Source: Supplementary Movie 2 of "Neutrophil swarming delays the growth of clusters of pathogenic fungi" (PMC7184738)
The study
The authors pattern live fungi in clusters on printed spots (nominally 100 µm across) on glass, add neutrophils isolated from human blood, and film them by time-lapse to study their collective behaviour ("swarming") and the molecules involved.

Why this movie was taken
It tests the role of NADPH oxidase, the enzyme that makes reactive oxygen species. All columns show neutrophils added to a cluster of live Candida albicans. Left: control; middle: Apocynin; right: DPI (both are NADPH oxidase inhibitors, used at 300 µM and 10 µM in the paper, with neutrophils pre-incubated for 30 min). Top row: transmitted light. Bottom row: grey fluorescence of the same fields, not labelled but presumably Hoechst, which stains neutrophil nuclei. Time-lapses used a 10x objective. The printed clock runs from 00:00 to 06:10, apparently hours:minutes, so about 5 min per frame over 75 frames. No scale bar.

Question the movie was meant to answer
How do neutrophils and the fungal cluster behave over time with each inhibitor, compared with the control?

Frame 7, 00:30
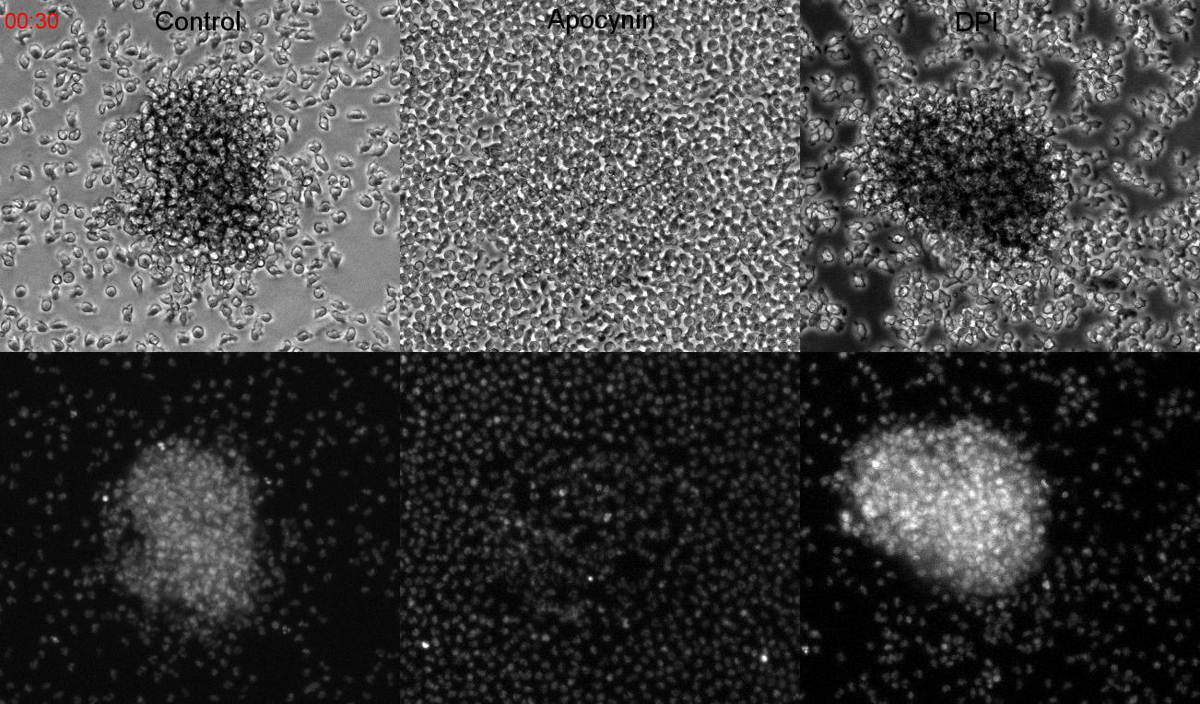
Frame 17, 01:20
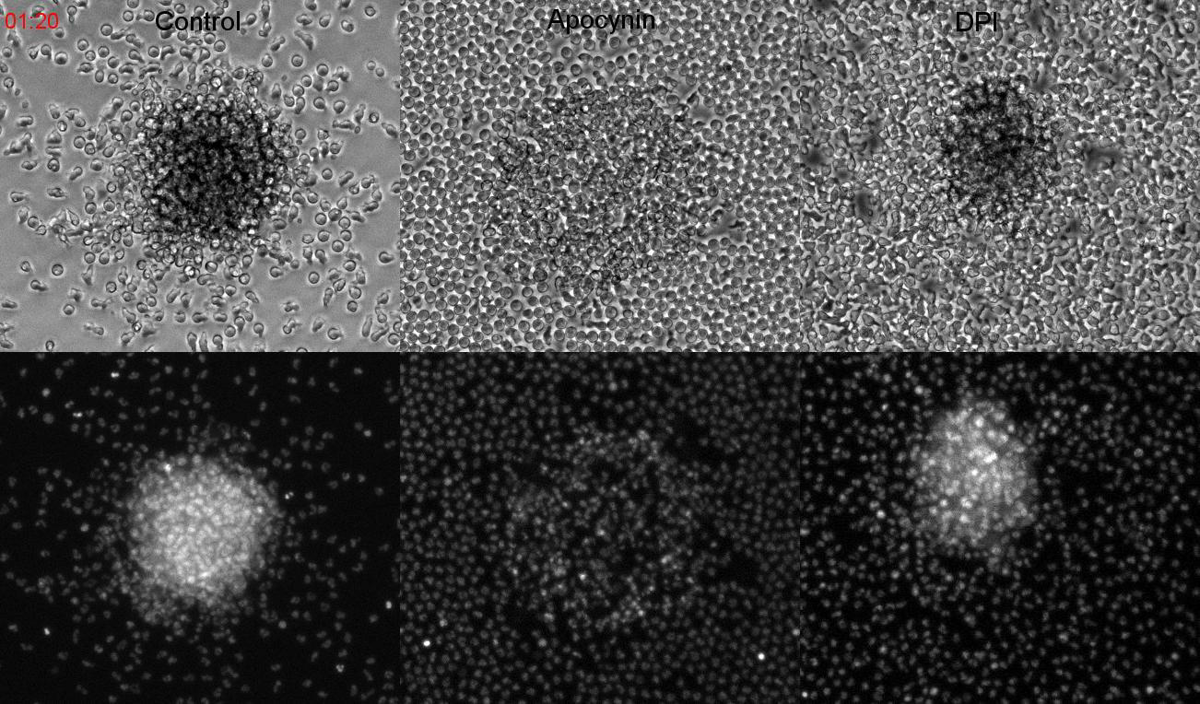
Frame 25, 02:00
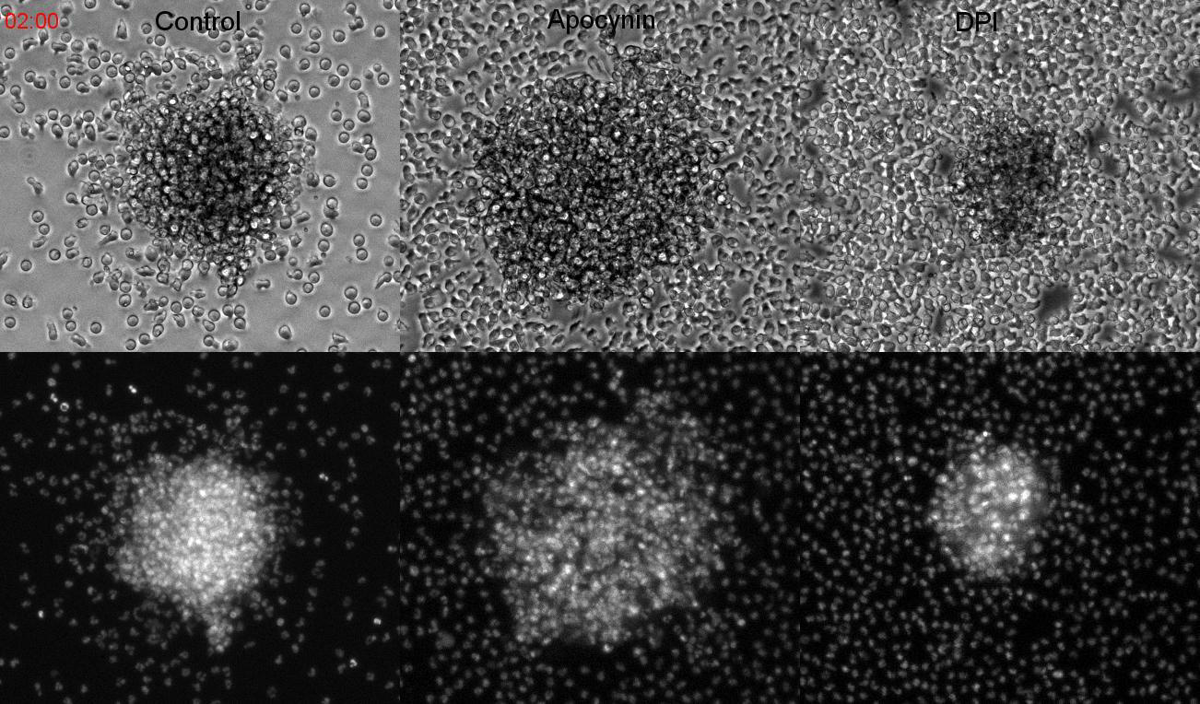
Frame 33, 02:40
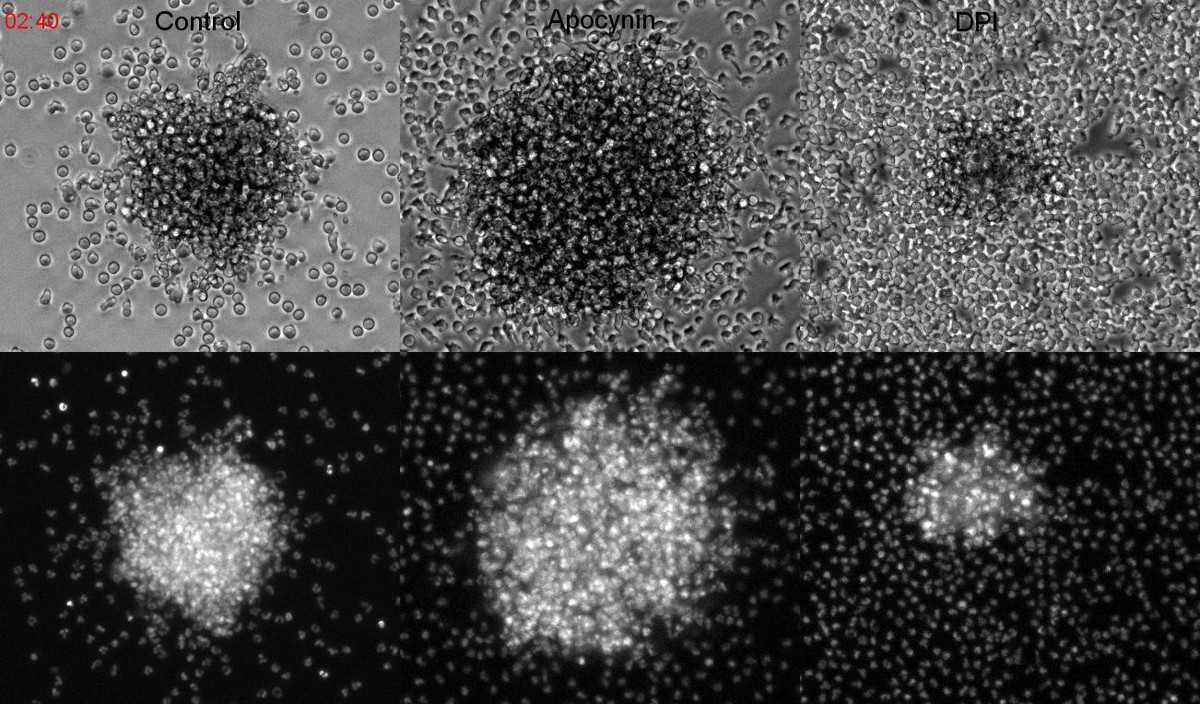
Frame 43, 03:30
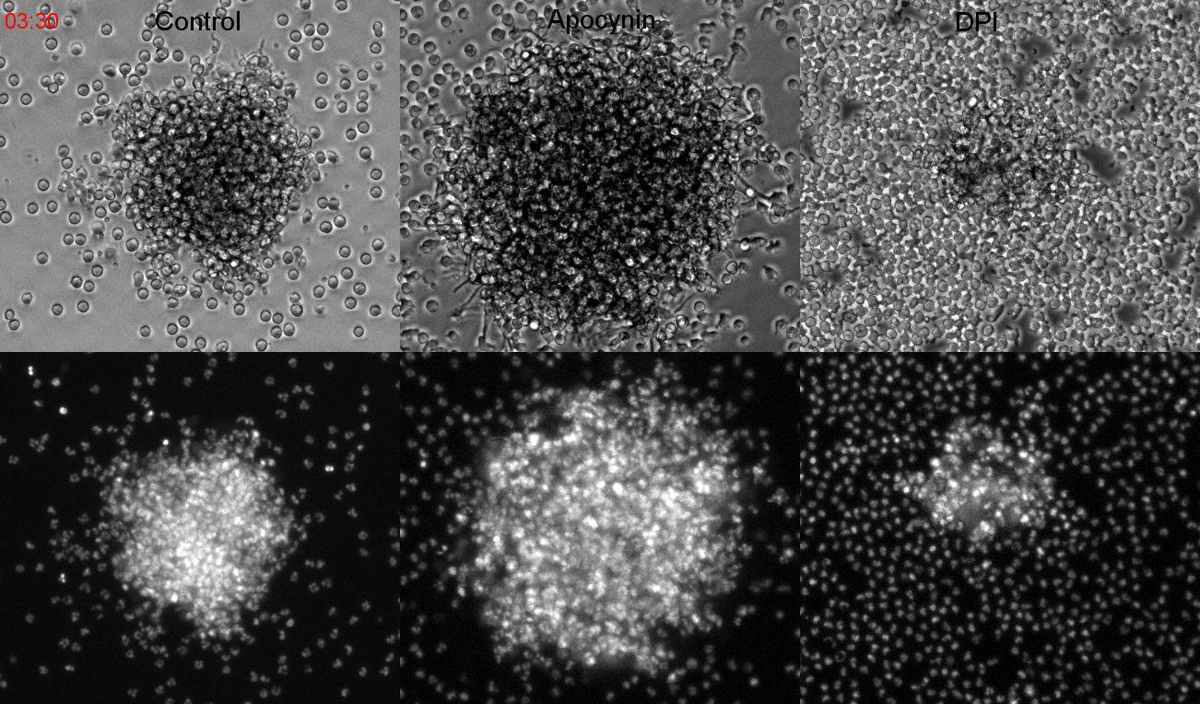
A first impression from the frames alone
The fastest, heaviest early swarm dissolves under DPI. Frames: DPI-treated cells cluster first and most densely by 00:20-00:30. The mass then shrinks and dims to a loose group of separate nuclei by 03:30, while the control swarm persists. Inference: initiating and maintaining a swarm may be separable, with DPI sparing or boosting initiation but removing retention, sustained signalling or energy supply. Knowledge: DPI inhibits many flavoenzymes, including mitochondrial ones. The patch also starts less dense, so exhaustion of accessible fungus is a strong alternative.

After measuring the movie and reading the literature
DPI swarms form fast, then fall apart
In the one field filmed with the drug DPI, human neutrophils pile densely onto a Candida patch within half an hour and most then disperse by about 01:40, while the one untreated swarm stays; the source paper already reports and plots this.

The causal tests are missing. Nothing in these files separates a DPI effect on neutrophils from one on the fungus, and the movie holds one field per condition.

What is seen is clear. In the one DPI field, neutrophils cover the Candida patch by 00:15 and the swarm peaks near 00:30-00:35. Scaled to the brightness of single nuclei, which rises over time, its signal is down 71% by 01:40 and 82% by 03:30. The one control swarm is slightly above its 00:30 value at 03:30. The share of field fluorescence over the patch, which needs no threshold, falls from 0.73 to 0.47 with DPI and rises from 0.76 to 0.82 in the control. Transmitted light agrees, and nuclei become denser around the swarm as it shrinks. The fastest loss precedes 01:40, earlier than the first reader implied. A small remnant persists.

Some measurements complicate this. DPI leads the control by only about one frame. The corrected control signal also falls by about half between 03:30 and 06:10, though its patch share holds; the paper sees visible nuclei fall after about 4 h as NETs form (Fig. 3d). At a low fixed threshold the DPI area partly recovers, because background nuclei brighten and merge. The DPI patch has about 25% fewer dark spots, and more neutrophils later surround it.

Sparse yeast is an unlikely sole cause. Untreated swarms are transient on 20-100 yeast, but those are small; above 100 yeast they persist (Fig. 1). DPI swarms dissolve across 36 swarms and three donors (Fig. 4a).

The proposed meaning, that starting and holding a swarm are separable, fits the course, but its cause is untested. CGD swarms, lacking oxidase activity, do not dissolve (46 swarms, Fig. 4e; Supplementary Fig. 10), so oxidase loss alone is unlikely. DPI also limits the fungus directly (Supplementary Fig. 7f), so the stimulus may fade. DPI raises LTB4 in human neutrophils (PMC10880102); linking that to the strong start is inference.

The source paper reports the phenomenon in its text, Fig. 4a, Supplementary Fig. 7b and the movie description, and raises off-target effects. One gap: Fig. 4a has no untreated group beside DPI. The nearest other paper opened treats the oxidase as a swarm terminator (PMC10777075), opposite to the late DPI result. The second movie has no DPI.

The observation is real and already published.

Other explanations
1) Sparser yeast. FOR: about 25% fewer spots; untreated swarms on 20-100 yeast can be transient (Fig. 1c). AGAINST: about 400 spots is far above the 100+ class, which persists (Fig. 1a,b); DPI swarms near 20,000 µm² at 30 min vanish in Fig. 4a. 0.04 as sole cause.
2) Fading fungal stimulus from DPI toxicity or rapid clearance. FOR: direct inhibition of the fungus. AGAINST: loss is under way by 01:00 (frame 13), early for growth arrest alone (inference). Not tested. 0.35.
3) Oxidase loss. FOR: DPI inhibits it; CGD swarms are also large early. AGAINST: CGD swarms persist to 12 h. 0.1.
4) Unmatched neutrophil supply. FOR: DPI field ends with more surrounding cells. It could help the heavy start. AGAINST: more cells should not disperse a swarm. 0.02 for the loss.
5) Bleaching, focus or display. AGAINST: nuclei brighten; corrected, threshold-free and transmitted-light measures agree. 0.01.
6) Neutrophil death. AGAINST: outside nuclei increase and look compact to the last frame; authors saw no NETs with DPI, data not shown. No death dye in this movie, so not excluded. 0.03.

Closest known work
Nearest: PMC7184738, the source (passages and figures opened): same observation, same movie, with replicates and the off-target caveat. Nothing is left as new except finer timing in one field.
PMC10880102 (passages opened): DPI raises LTB4 and total leukotrienes in human neutrophils with Salmonella; no swarm dissolution in the passages read.
PMC10777075 (passages opened): oxidase dispensable for starting swarms and acts as terminator; blocking the pentose phosphate pathway enlarges late clusters, opposite to late DPI.
PMC11705959 (abstract opening only): SYK inhibitors impair swarming to fungi.
PMC12636483 (abstract opening only): a fungal toxin causes neutrophil apoptosis and swarm disruption.

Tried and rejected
Bleaching, saturation, repeated frames and defocus: rejected. My earlier statement that the remnant stays flat after 01:40 holds only for uncorrected signal; corrected for brightness it keeps falling. Automatic yeast-patch segmentation merged the patch with neutrophils; replaced by hand-placed circles. In-swarm nuclei counts fail because nuclei overlap; not used. Low fixed thresholds late in the DPI field merge with surrounding nuclei; not used late. Sparse yeast as sole cause: weakened.

